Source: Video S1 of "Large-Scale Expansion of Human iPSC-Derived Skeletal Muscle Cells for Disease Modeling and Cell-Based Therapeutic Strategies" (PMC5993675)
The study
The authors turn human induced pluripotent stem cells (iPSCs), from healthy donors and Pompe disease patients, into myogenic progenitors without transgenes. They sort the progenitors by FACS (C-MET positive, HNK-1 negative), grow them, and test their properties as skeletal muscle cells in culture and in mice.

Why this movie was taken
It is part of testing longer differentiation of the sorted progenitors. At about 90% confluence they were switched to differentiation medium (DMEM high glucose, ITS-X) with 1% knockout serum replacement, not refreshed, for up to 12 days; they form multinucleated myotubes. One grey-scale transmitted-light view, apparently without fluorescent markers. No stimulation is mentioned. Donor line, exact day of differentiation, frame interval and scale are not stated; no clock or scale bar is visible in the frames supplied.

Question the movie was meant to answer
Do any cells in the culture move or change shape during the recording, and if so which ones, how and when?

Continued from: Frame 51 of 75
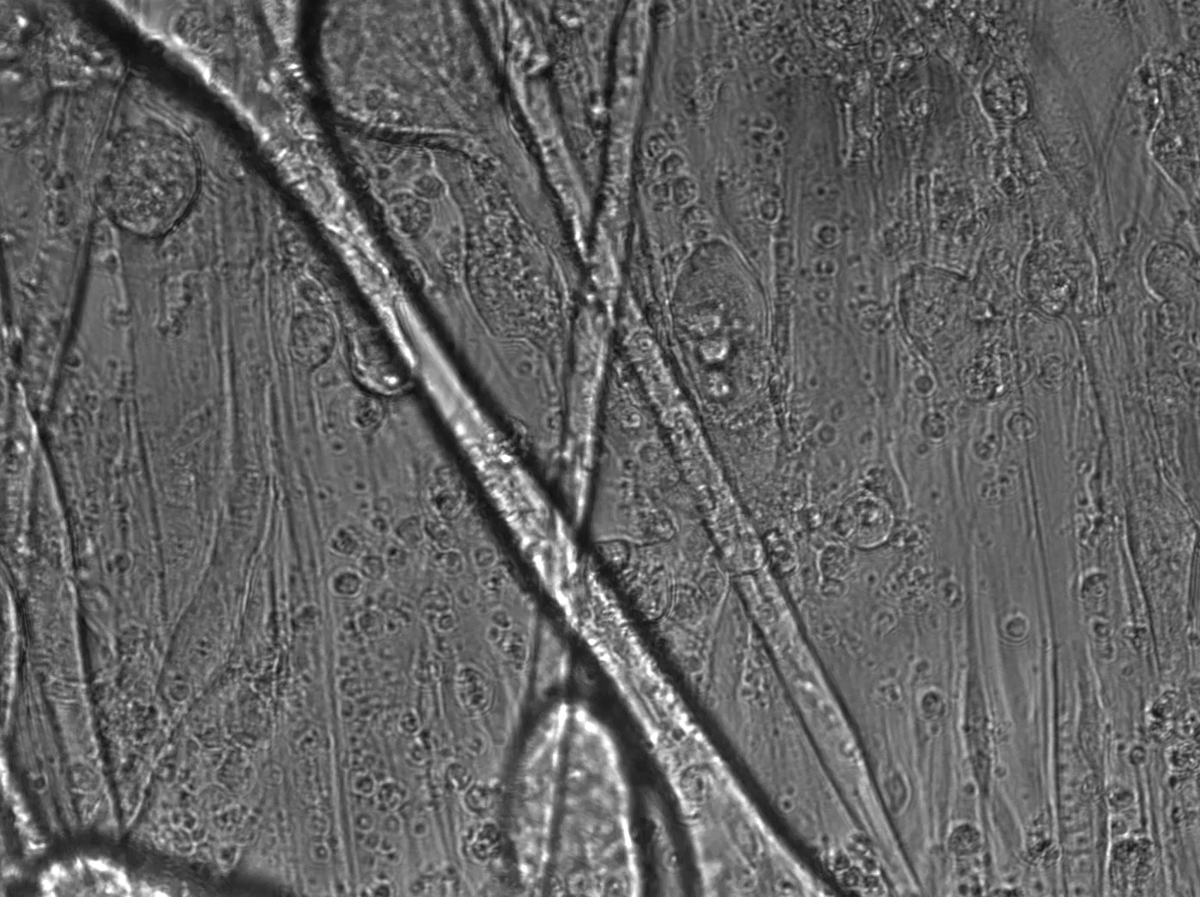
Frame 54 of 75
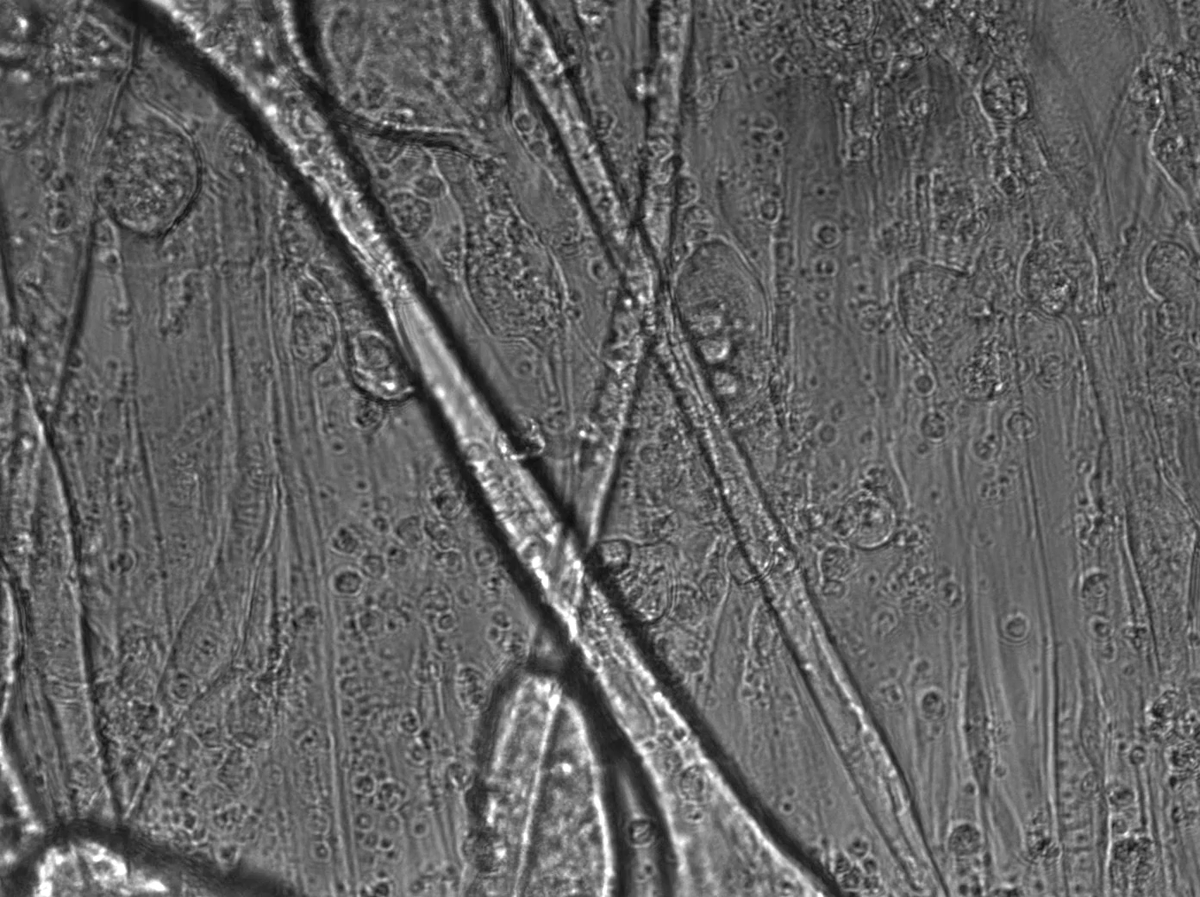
The sixth twitch relaxes in the familiar sequence, so the short rest before it has not visibly impaired release; calcium reuptake and elastic recoil remain the likely causes. In the first frame interval the crossing pair only begins to move away from the thick myotube, while the blunt-ended myotube still edges toward it, widening the exposed strand, and the thick one's upper part still swings outward. In the second, the pair makes most of its return and the blunt-ended myotube reverses, moving sideways and forward over much of the strand. The thick myotube's upper part swings back partly in the second and most in the third, clearing the rounded body, so its lag recurs.

The refractile body ends outside the thick myotube's right margin. It moves outward relative to nearby fixed bodies, with the pair, and farther than the myotube beneath it. That fits a neighbour releasing its tug on the body, or the myotube rolling back.

The far-edge myotubes shift slightly inward; most flat cells stay put.

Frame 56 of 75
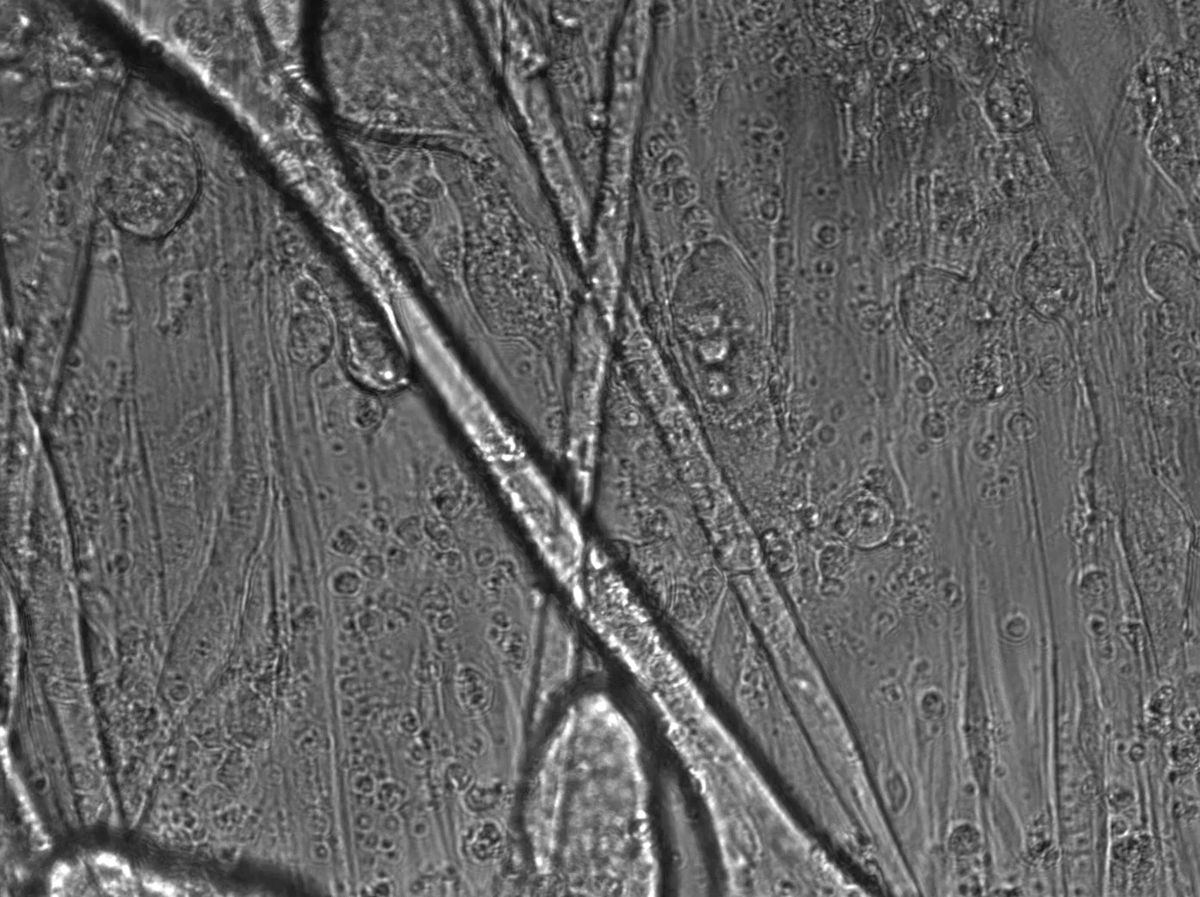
The myotubes contract a seventh time, probably because another spontaneous excitation has released calcium. This onset again comes about five frames after the last, so two short intervals now follow the long pause. That hints at a faster bout of firing rather than the simply irregular firing I favoured, though two intervals are few.

The main group moves little through frame 55, then jumps within one interval. The pair is drawn toward the thick myotube, whose upper part swings away, partly covering the rounded body again, while its lower part shifts the opposite way, farther than in the sixth twitch. The blunt-ended myotube retreats toward it, exposing the strand along its side. The pull starts after most of the return is over, so the twitches remain separate rather than fusing into sustained contraction.

The strand of cells beyond the pair shortens strongly again, its ends drawing together, after staying still through the fifth and sixth twitches. It moves only with some main twitches, so it probably needs its own excitation, or receives one only intermittently.

The refractile body moves against the thick myotube's displacement, in the same direction as the pair, so a neighbouring cell may be pulling it. The far-edge myotubes shift only slightly, without a lead, and most flat cells stay put.

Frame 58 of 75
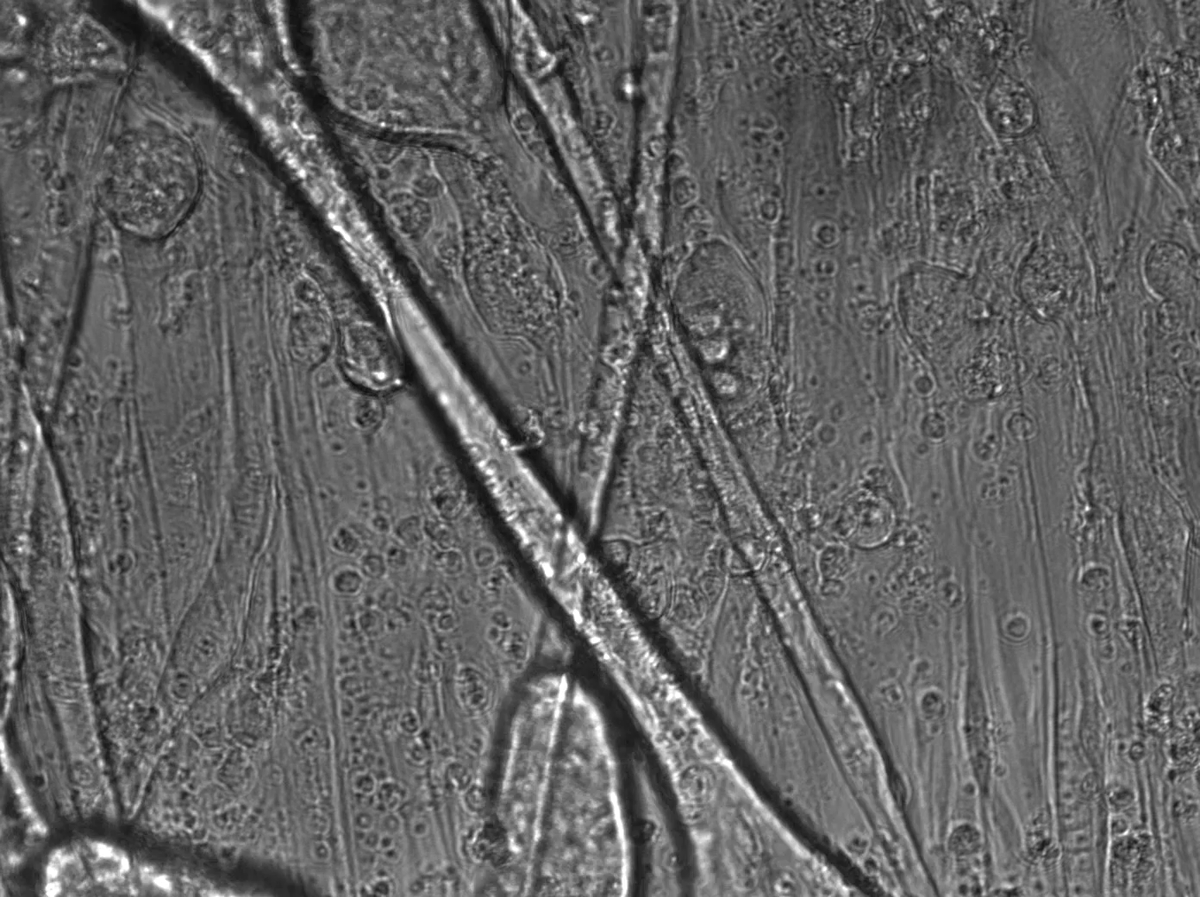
The seventh twitch is relaxing in the order seen before, so the faster bout has not visibly slowed release; calcium reuptake and elastic recoil again fit best. The crossing pair swings away from the thick myotube over both frame intervals, more in the second, while that myotube's lower part retreats the opposite way. The blunt-ended myotube barely moves at first, then shifts sideways and forward over much of the strand, carrying its midline along.

The thick myotube's upper part and side arm edge farther from the pair in the first interval and start back in the second, most clearly at the top end, so the lag of about one frame recurs. Fine cross-ridges remain along its middle and lower margins, so parts of it may still be shortened while its neighbours let go, though I cannot exclude striations.

The strand of cells beyond the pair shortens further, by about 3% of its length in all, and stays short while the main group returns, so it is again slower to relax.

The refractile body moves with the pair to the thick myotube's margin, clearly relative to flat cells, which fits a pull from a neighbour or rolling. Far-edge myotubes and most flat cells barely move.

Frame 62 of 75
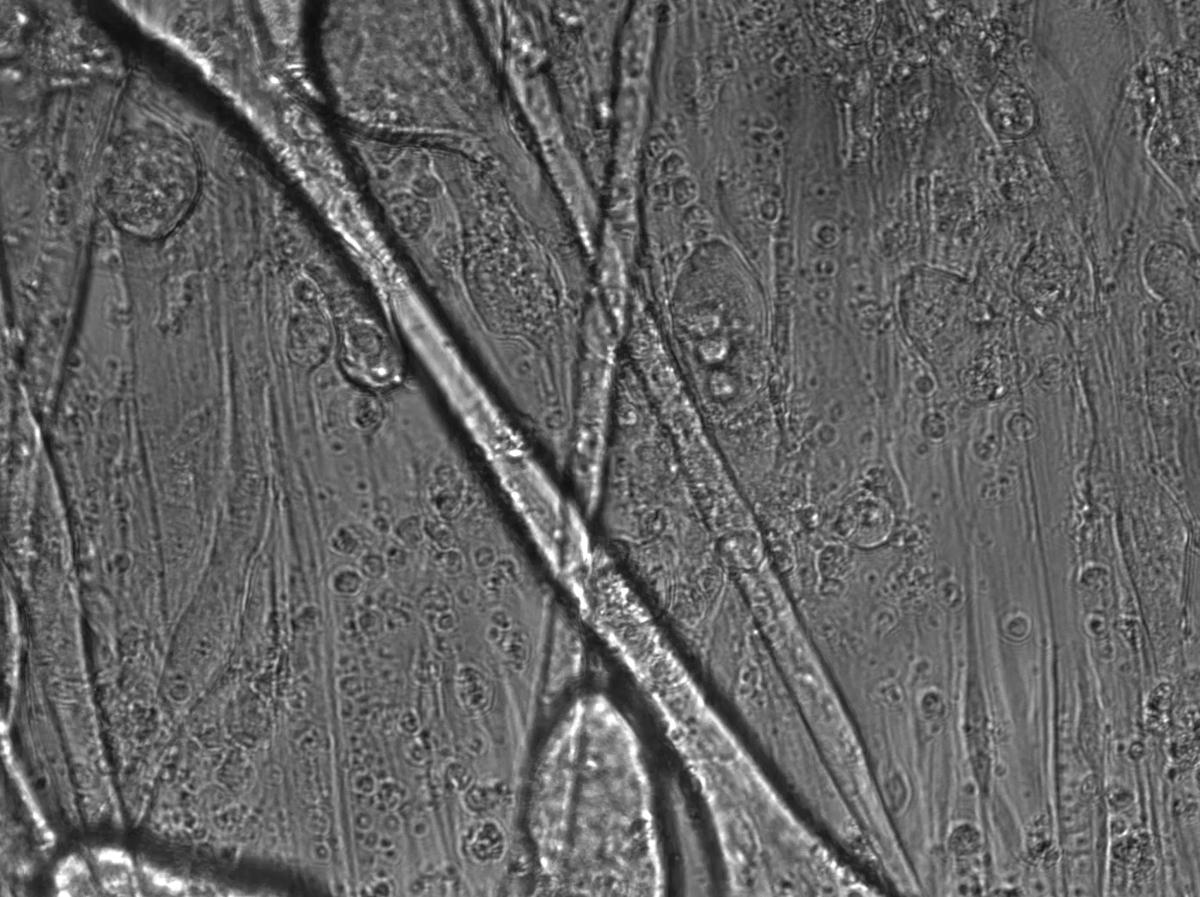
The myotubes finish most of their relaxation and then contract an eighth time, probably because spontaneous excitation has again released calcium from the sarcoplasmic reticulum. Through frame 60 the thick myotube's upper part and side arm return toward the crossing pair, and the blunt-ended myotube moves sideways over more of the strand. By frame 61 the pair has jumped toward the thick myotube, whose top swings away while its lower part shifts the opposite way. The blunt-ended myotube retreats toward it and edges closer by frame 62, exposing the strand. The side arm barely swings away yet, consistent with its usual lag.

This is the third onset interval of about five frames, so a faster, fairly regular bout now fits well; what sets its pace is not visible.

The strand of cells beyond the pair has only partly lengthened by frame 60 when it shortens again with this twitch. Its slower relaxation leaves it some residual shortening at this pace, the beginning of summation.

Cross-ridges persisted in the thick myotube's middle through relaxation, weakening my suggestion that they marked lingering contraction. Below the crossing its texture becomes rougher as it contracts, perhaps by folding. The refractile body moves inward over it, with the pair, still leaving rolling or tugging possible. Most flat cells and the far-edge myotubes barely move.

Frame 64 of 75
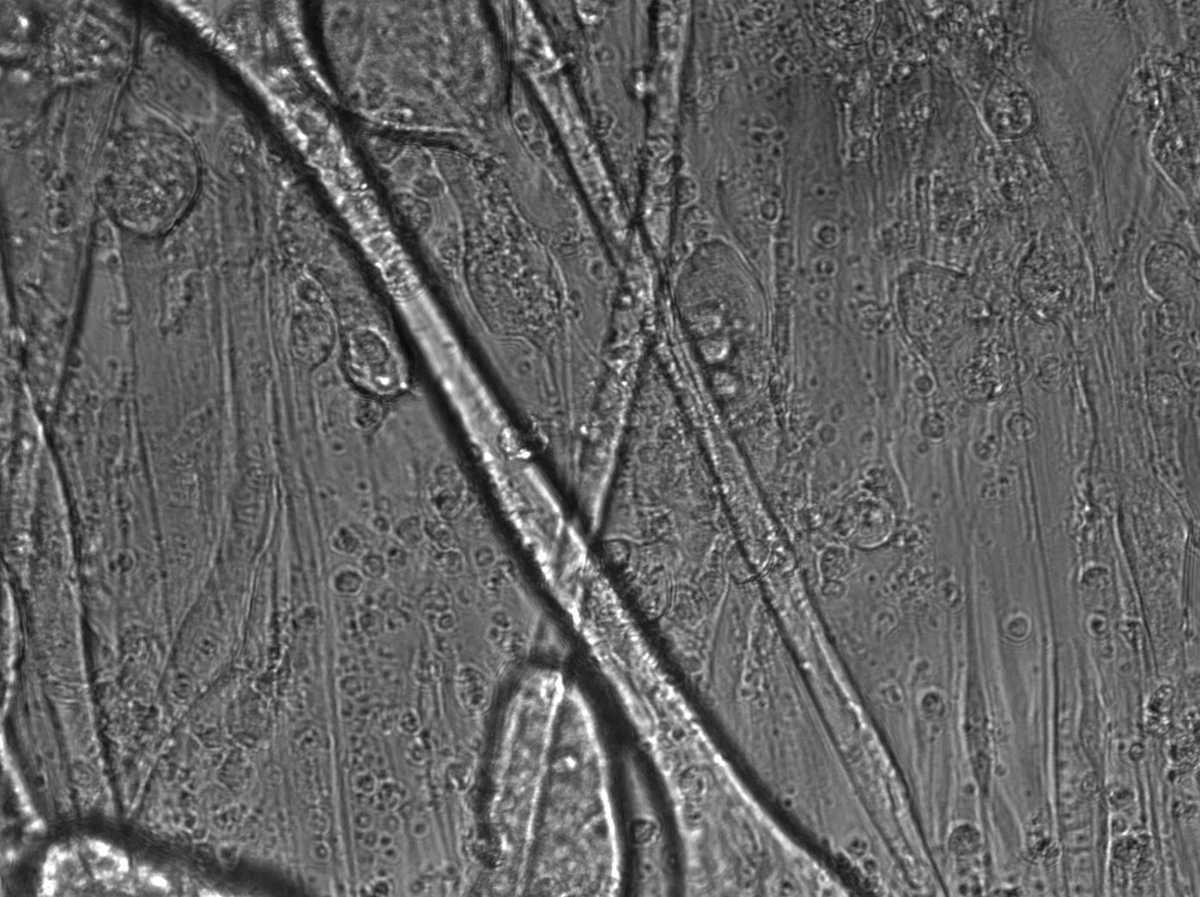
The eighth twitch is largely released within two frame intervals, so the short rests of the faster bout still have not visibly slowed relaxation; calcium reuptake and elastic recoil remain the likely causes. Most of the return comes in the first interval: the crossing pair swings away from the thick myotube, whose lower part retreats the opposite way, and the blunt-ended myotube moves sideways and forward over much of the strand, carrying its midline along. The second interval adds smaller steps.

This time the thick myotube's top end swings back with the pair, while the side arm's junction follows mainly in the second interval. The lag therefore seems to belong more reliably to the side-arm region than to the whole upper part, perhaps because another cell loads it there. Round, probably nuclear outlines reappear in that upper stretch.

The refractile body again moves outward with the pair, leaving tugging or rolling possible. Far-edge cells shift slightly; flat cells stay put.

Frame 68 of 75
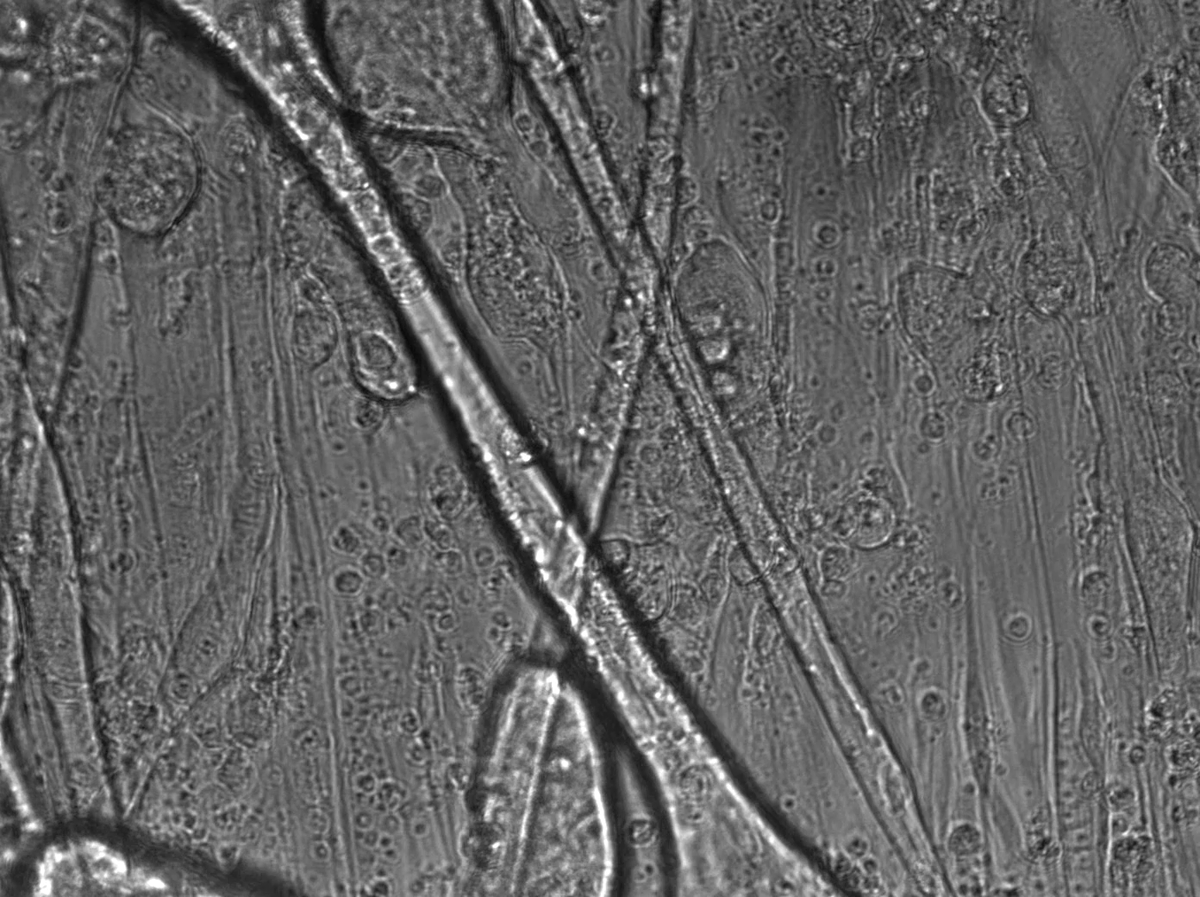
The main group of myotubes finishes relaxing from the eighth twitch and then rests, probably as stretched attachments recoil slowly after most calcium has been taken back up. The side-arm region of the thick myotube completes its lagging swing toward the crossing pair while the lower part creeps the opposite way. The blunt-ended myotube eases farther sideways. The pair and the refractile body barely move. The thick myotube now lies very close to its frame 1 position, which it had not regained in any of the earlier rests.

A ninth twitch would have been due around frame 66 at the recent five-frame pace, but none has appeared seven frames after the last onset. The fast bout has therefore paused or ended, which favours firing in bouts over a fixed rhythm, though the cause is not visible.

The rounded body beside the thick myotube shifts with that cell, so it is probably attached. The strand of cells beyond the pair creeps lengthwise with the granular bodies on it as its ends move apart again. This is its relaxation from the eighth twitch, outlasting that of the main group by several frames, perhaps because calcium is cleared more slowly there. Most flat cells stay put.

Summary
Human iPSC-derived myogenic progenitors have become long myotubes, presumably multinucleated, that repeatedly contract and relax without any mentioned stimulation. Spontaneous excitation probably releases calcium from the sarcoplasmic reticulum and engages myosin; calcium reuptake and elastic recoil then restore length. Neither calcium nor voltage was imaged, but other myotubes from human pluripotent stem cells show spontaneous action potentials [PMC4672046] and calcium transients [PMC5760720].

The main group twitches eight times, with onsets at frames 4, 12, 21, 33, 46, 51, 56 and 61. The intervals lengthened from 8 to 9, 12 and 13 frames, then fell to five for three intervals. No ninth twitch appears through frame 75, the end. The frame interval is unknown, so I cannot give rates in seconds.

The main jump took one or two frame intervals and the return longer, with late creep. The thick myotube, crossing pair and blunt-ended myotube moved together, probably because crossings and attachments transmit force. After the first twitch the thick myotube settled about a third of its width away from where it began, and it regained its frame 1 position only after the eighth. Two other groups moved with only some twitches: the far-edge myotubes, and a thin strand of cells beyond the pair.

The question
Yes. Several myotubes move and change shape abruptly and reversibly. The thick myotube usually bends about its middle, the crossing pair is drawn toward it, and the blunt-ended myotube retreats, then advances. Frames 4, 12, 21–22, 33, 46, 51, 56 and 61 show contraction; frames 6, 14, 24, 35–37, 48–49, 53–54, 58 and 63–64 show relaxation. The far-edge myotubes sweep inward later, peaking near frames 7 and 24–25, after the first and third twitches only. The strand shortens by about 3% with twitches 1, 2, 7 and 8, weakly with 4, and not with 3, 5 or 6. Many flat cells move hardly at all, arguing against stage drift.

The movie answers clearly whether and how cells move, but only partly which ones generate force. The strand's ends draw together, which points to its own contraction; in the main group, dragged and contracting cells look alike. Timing is known only in frames. It cannot prove the calcium mechanism or compare donors.

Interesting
1. Twitch spacing lengthened, then switched to a bout of five-frame intervals (frames 46–61) that ended in a pause of at least 14 frames. This could reflect unstable membrane excitability or shifting calcium handling. The spacing is certain; bouting as a regular behaviour is tentative from eight events. Longer recordings with calcium and voltage dyes, plus sodium-channel block, would test it.

2. The thick myotube's upper part and side-arm region usually kept moving outward for about one frame while its neighbours began to relax (frames 5, 13, 34, 52, 57), but in the fifth twitch (frame 46) the side arm was drawn toward the pair instead. Another cell may pull on it and not always fire, or calcium may fall later there. The lag and the exception are clear; their cause is not. Local calcium imaging and laser-cutting the side arm would separate these.

3. The far-edge myotubes and the strand beyond the pair follow different subsets of the main twitches: the far-edge cells start about a frame later, the strand with the jump, and neither shows a large contraction on its own. They may be separate contractile units that receive excitation from the main group, by current or by stretch, with frequent failures. The timing is well supported; the coupling is a guess, and cells outside the field could pull the far-edge group. Wider-field calcium imaging would show who fires; gap-junction block or myosin inhibition during that imaging would test whether coupling is electrical or mechanical.

